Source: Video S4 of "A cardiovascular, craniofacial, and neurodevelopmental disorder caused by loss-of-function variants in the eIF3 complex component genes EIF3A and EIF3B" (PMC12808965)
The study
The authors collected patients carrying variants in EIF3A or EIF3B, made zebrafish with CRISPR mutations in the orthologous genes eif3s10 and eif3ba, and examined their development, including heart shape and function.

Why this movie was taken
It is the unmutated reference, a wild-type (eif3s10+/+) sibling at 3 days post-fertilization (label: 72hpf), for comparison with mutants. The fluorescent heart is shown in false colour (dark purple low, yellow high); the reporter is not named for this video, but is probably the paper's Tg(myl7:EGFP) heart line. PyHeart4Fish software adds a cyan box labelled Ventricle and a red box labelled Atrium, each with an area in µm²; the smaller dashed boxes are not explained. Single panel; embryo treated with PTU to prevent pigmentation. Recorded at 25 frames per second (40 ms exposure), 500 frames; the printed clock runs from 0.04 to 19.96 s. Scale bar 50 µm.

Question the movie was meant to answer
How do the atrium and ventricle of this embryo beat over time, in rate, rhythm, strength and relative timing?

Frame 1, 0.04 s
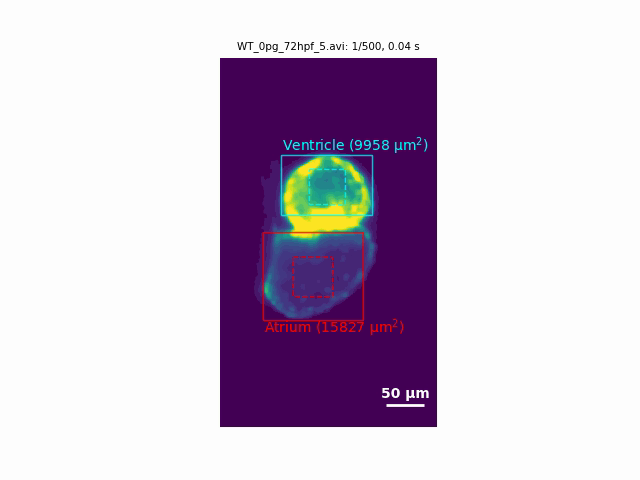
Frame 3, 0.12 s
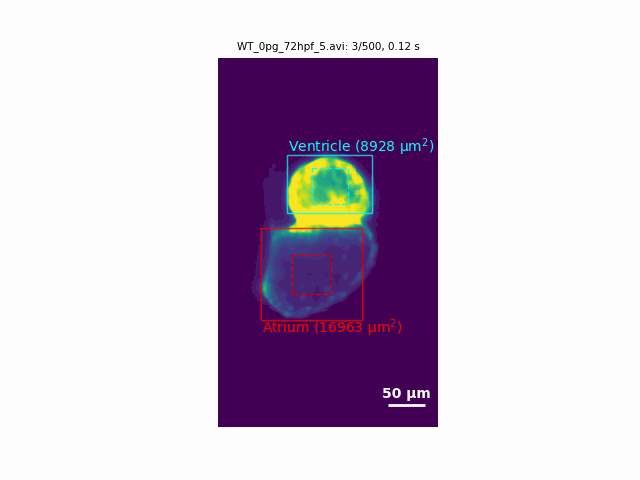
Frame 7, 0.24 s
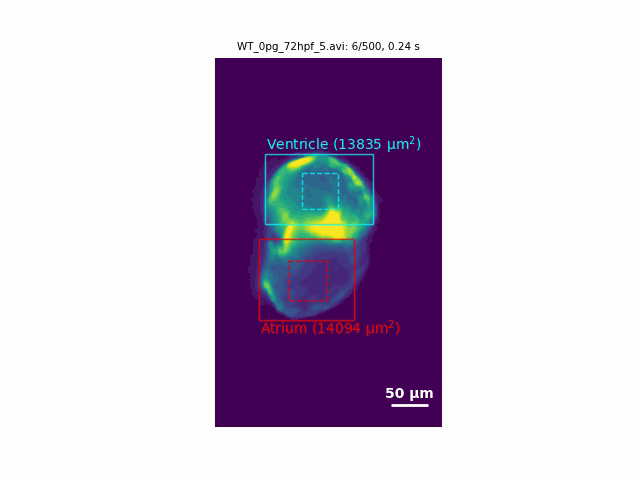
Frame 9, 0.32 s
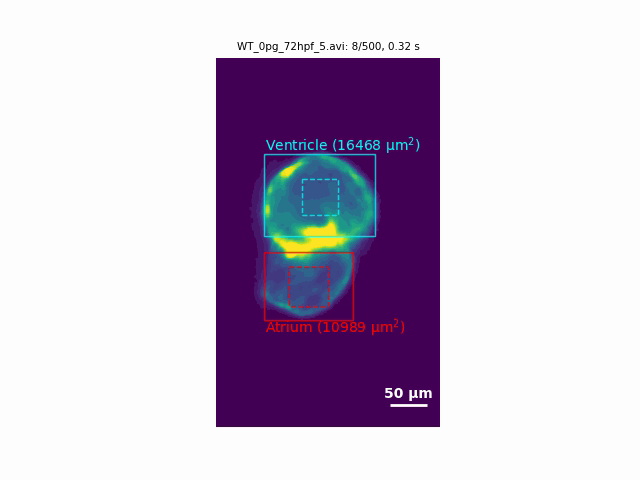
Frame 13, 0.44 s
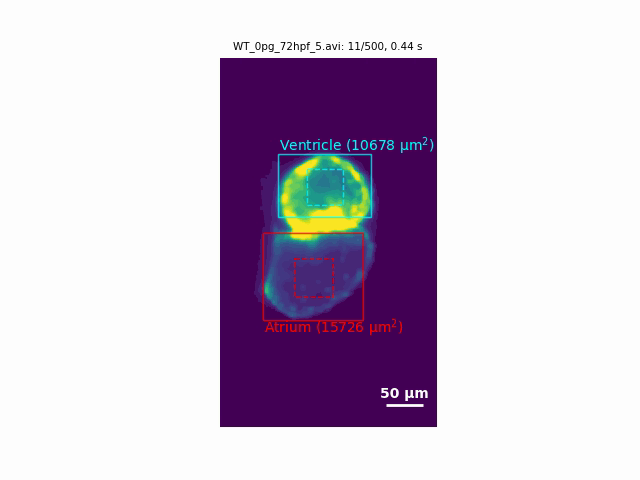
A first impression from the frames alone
Atrial contraction travels across the chamber, and the early side fades before emptying ends. The first side wall brightens at 0.20-0.24 s, the far wall and opposite free wall peak near 0.32 s, and the first side is already fading by 0.28 s. The 3.44-3.84 s beat repeats this order. Pacemaker initiation at the venous pole is established. I infer an activation front crossing the atrium in about 0.1 s, with early muscle perhaps relaxing or being re-stretched while late muscle still shortens. That sequence could wring blood toward the canal. Only muscle density is imaged, not voltage or calcium.

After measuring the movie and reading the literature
Atrial brightening sweeps from one side across
In this one normal zebrafish embryo every measured atrial beat (46 of 46) brightens one side wall first and the opposite wall about a tenth of a second later, but the dimming of the first wall seems to be mostly bright muscle sliding along the wall, so early relaxation or stretch is not shown.

Not testable here: activation (no voltage or calcium), the venous pole (no marker), strain (no tracked cells) and tilt (one plane). One measurement came out against my first draft: onsets on the two sides are 89-94 ms apart, not 30-50 ms.

The first reader saw atrial brightening pass from one side wall to the far wall and the opposite wall. It is there in all 46 beats tested: the right wall peaks two or three frames after the left, and the far wall also peaks after the left. The order of far wall and right wall is resolved in only 61% of single beats. Folding the very regular beats together puts the peaks at -28 ms on the left, +63 ms at the far wall and +88 ms on the right, relative to ventricular relaxation. The sweep is not perfectly ordered: the upper right peaks early (+57 ms), next to the contaminating canal. A gain control is flat, and chord widths, which do not depend on cropping, narrow in sequence too.

The left wall does dim before the chamber finishes shrinking. In a fixed window it is below its own rest when the right wall peaks, in 46 of 46 beats. But following the whole left half of the outline changes the picture: the upper part loses brightness as the part next to it gains, and the brightest patch slides about 40 µm and back. Averaged over that half, the dip is only 14%. So early relaxation or stretch is mostly unsupported. Wringing toward the canal is not supported either: the chord nearest the canal narrows first.

The other wild-type heart has the same order in 43 of 43 beats. Two mutants also have it (24 of 24; 18 of 22 with four ties), so it is no mark of genotype, though the second mutant shows no dimming below rest (0 of 22) and is poorly sampled; a third could not be measured. That is two wild-type and two mutant embryos, all in similar views.

The source paper gives one trace per chamber and does not address order within the atrium. Contraction starting at the inflow and continuing through the atrium has been filmed (PMC3473062), and calcium travels the same way (PMC2430899). The lag here is longer than the 32.5 ms activation time cited for a 3-day heart (PMC5100939); conditions and exposure blur differ, so I draw no conclusion from that. The sweep is real as a brightness pattern and fits known biology. What is new is timing detail in one embryo, and a warning that a fading wall can be a sliding one.

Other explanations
1. Bright muscle sliding along the left wall (about 75% likely to be the main reason for the early-side fade). For: upper-left falls as lower-left rises and the brightest spot shifts about 30 px (about 40 µm) and returns. Against: a 14% whole-half dip remains. It does not explain the later bottom and right peaks (right wall about 44 to 92).
2. Tilt, folding or focus change of the contracting atrium (about 20% as main cause of the order). For: single plane; canal plane descends as the ventricle fills. Against: chord widths also narrow in sequence and mmc10 repeats the order in 43/43 beats, though in a similar view.
3. Ventricle or canal glow (about 15% as main cause; certain near the canal). For: very bright canal; upper right peaks early (+57 ms), when the ventricle is full. Against: left rise precedes ventricular relaxation and the lower walls farthest from the canal follow the order.
4. Cropping, repeats or display scaling (under 5%). Handled; halo gain control flat.

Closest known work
Nearest: PMC3473062 (opened): high-speed video of wild-type zebrafish embryos shows contraction starting in the inflow region and continuing in the atrium, then ventricle. Same: mechanical order. New here: only wall-by-wall timing in one embryo at 3 days and the separation of sliding from fading.
PMC2430899 (opened): calcium activation travels from sinus venosus across the atrium to the canal at 36-48 hpf. Differs: calcium, not shortening.
PMC5100939 (opened): cites about 32.5 ± 5 ms atrial activation at 3 dpf. Differs: electrical, shorter than the lag here.
PMC3751826 (opened): peristaltic atrial motion from inflow tract to canal at 20-30 hpf. Differs: earlier tube stage.
PMC4161048 (opened): voltage maps with motion blocked.
PMC10283270 (opened): tracks atrial nuclei at 200 volumes/s; no inflow-to-outflow timing in the passages read.
PMC8771564 (opened): atrial calcium from regions over the chamber wall. PMC10126419 (opened): PyHeart software, chamber averages.

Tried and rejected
My first-draft claim that onsets differ by only 30-50 ms: withdrawn; measured 89-94 ms. My first-draft statement that mmc8 brightens nearly at once: corrected; right later in 18/22 beats, same frame in 4, but its rays cross a saturated canal. Absolute wall motion: rejected because panels are re-cropped. Whole-canvas saturation count: invalid, redone. Upper-wall windows: contaminated by canal. Automatic hot-spot search: jumps to the canal at 26-78 ms. Contour peak times: noisy locally; at -61 and -44 ms the outline and right-wall values in the contour method are unreliable because the outline breaks (right arc length 220 and 177 px). mmc11: beat detection inconsistent (105 versus about 50 bpm). Sampling angles in the other movies were fixed in the panel, not matched to anatomy.

